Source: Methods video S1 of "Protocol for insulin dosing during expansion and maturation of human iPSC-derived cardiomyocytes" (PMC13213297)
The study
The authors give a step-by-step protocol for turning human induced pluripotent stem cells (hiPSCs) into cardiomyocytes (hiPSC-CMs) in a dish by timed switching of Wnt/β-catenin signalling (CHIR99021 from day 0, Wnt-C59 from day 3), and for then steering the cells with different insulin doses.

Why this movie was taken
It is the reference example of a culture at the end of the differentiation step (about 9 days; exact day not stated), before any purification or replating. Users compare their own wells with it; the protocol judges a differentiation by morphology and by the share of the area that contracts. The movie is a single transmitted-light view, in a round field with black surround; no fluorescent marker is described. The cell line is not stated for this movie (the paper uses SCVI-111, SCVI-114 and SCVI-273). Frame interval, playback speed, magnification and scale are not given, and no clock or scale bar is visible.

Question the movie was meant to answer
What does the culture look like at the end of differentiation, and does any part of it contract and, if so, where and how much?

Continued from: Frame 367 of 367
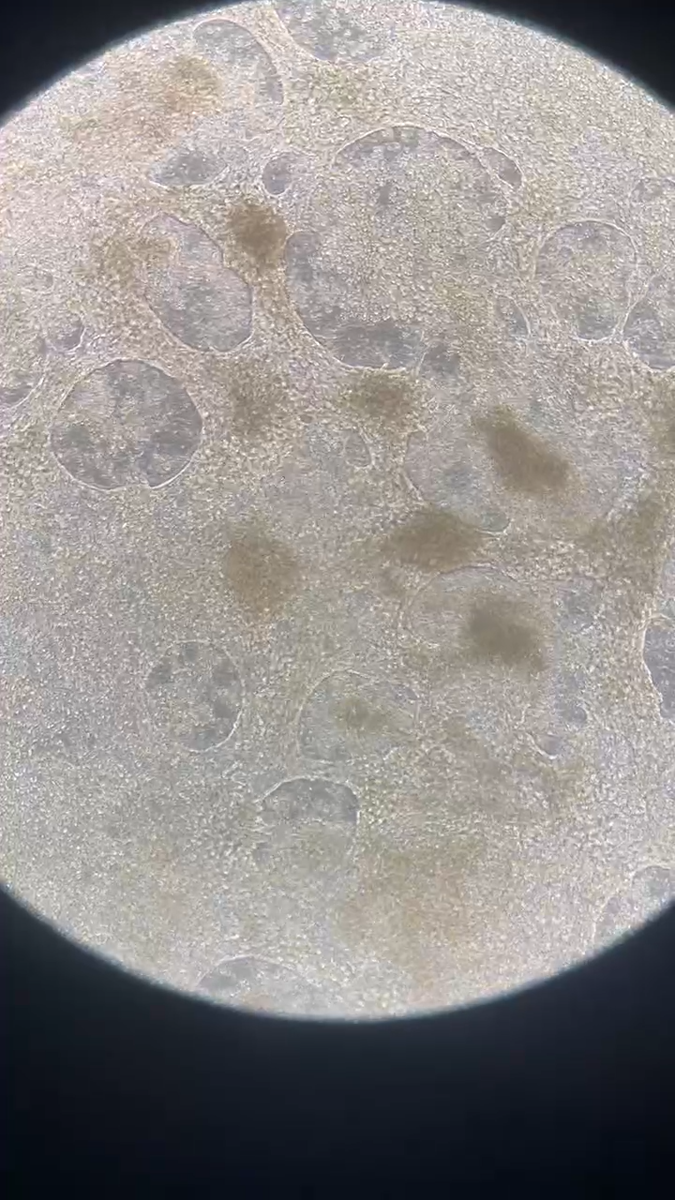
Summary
This sheet, directed from mesoderm to a cardiac fate by Wnt activation and then inhibition, very probably contains electrically coupled, beating cardiomyocytes. In such cells, spontaneous depolarisation raises cytosolic calcium, sarcomeres shorten, and gap junctions spread excitation; calcium removal then allows relaxation.

Eleven beats cross the field, peaking at the flank patch near frames 22, 64, 96, 143, 167, 191, 215, 246, 283, 322 and 352. Each is a travelling wave. Tissue beyond the topmost dark mound shortens first, then the flank and the isolated mound, then the lower tissue about 10 to 14 frames after the start, and recoil follows in the same order. The flank patch is first stretched by about 8%, then flattened to about 7% below its resting height, then reopens. The gaps are 42, 32, 47, 24, 24, 24, 31, 37, 39 and 30 frames, so the rhythm is uneven while the route stays the same. Mounds, bands and thin patches keep their arrangement, so no lasting remodelling accompanies the beating. The view drifts slowly throughout and focus improves early, but neither reverses with the beats.

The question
At the end of differentiation the culture is a nearly confluent, uneven sheet, with dense mounds and bands around thin, rounded patches (frames 1 and 367). Part of it contracts, along a path from beyond the topmost mound through the flank and centre to the lower tissue; some tissue at the opposite edge follows late. In each beat roughly two-fifths of the mapped field shrinks locally by more than 4% in area, and about 70% by more than 2%, against at most 1% of it during a rest. Local shrinkage is a better guide than displacement, because still tissue can be dragged, but the share depends on the threshold. It therefore cannot be matched directly to the protocol's guide of 80% contractile area, and no marker identifies cardiomyocytes. The two outer dense mounds and most of the large upper thin area hardly shorten. Beats per minute cannot be given without a time scale.

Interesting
1. The contraction sweeps the field in one direction on every beat and stretches tissue ahead of it. Slow conduction from a pacemaking site at or beyond the field's edge is the simplest cause, but mechanical interaction also shapes timing: in other work hiPSC-CM monolayers on rigid plastic show multiphasic contraction even where action potentials match (PMC9299844). I am sure of the order, moderately sure of conduction. Simultaneous voltage imaging and motion tracking, with pacing from the opposite side, would separate them.

2. The two outer dense mounds stay nearly still, and the isolated mound is carried a long way while hardly shrinking itself. Mounds may contain few cardiomyocytes, or be contractile but stiff or thick. I am sure of the low shortening, not its cause. Calcium imaging followed by cardiac troponin T and stromal-marker staining of the same field would test this.

3. The beat interval changes nearly twofold, and the longest gap, 47 frames, is about twice the shortest, 24. Uneven firing or an impulse that failed before entering the field could each explain it; the other gaps are not multiples of 24, which favours uneven firing. I am sure of the intervals, unsure of the cause. A longer recording with voltage imaging around the pacemaking site would show whether impulses arise and fail there.

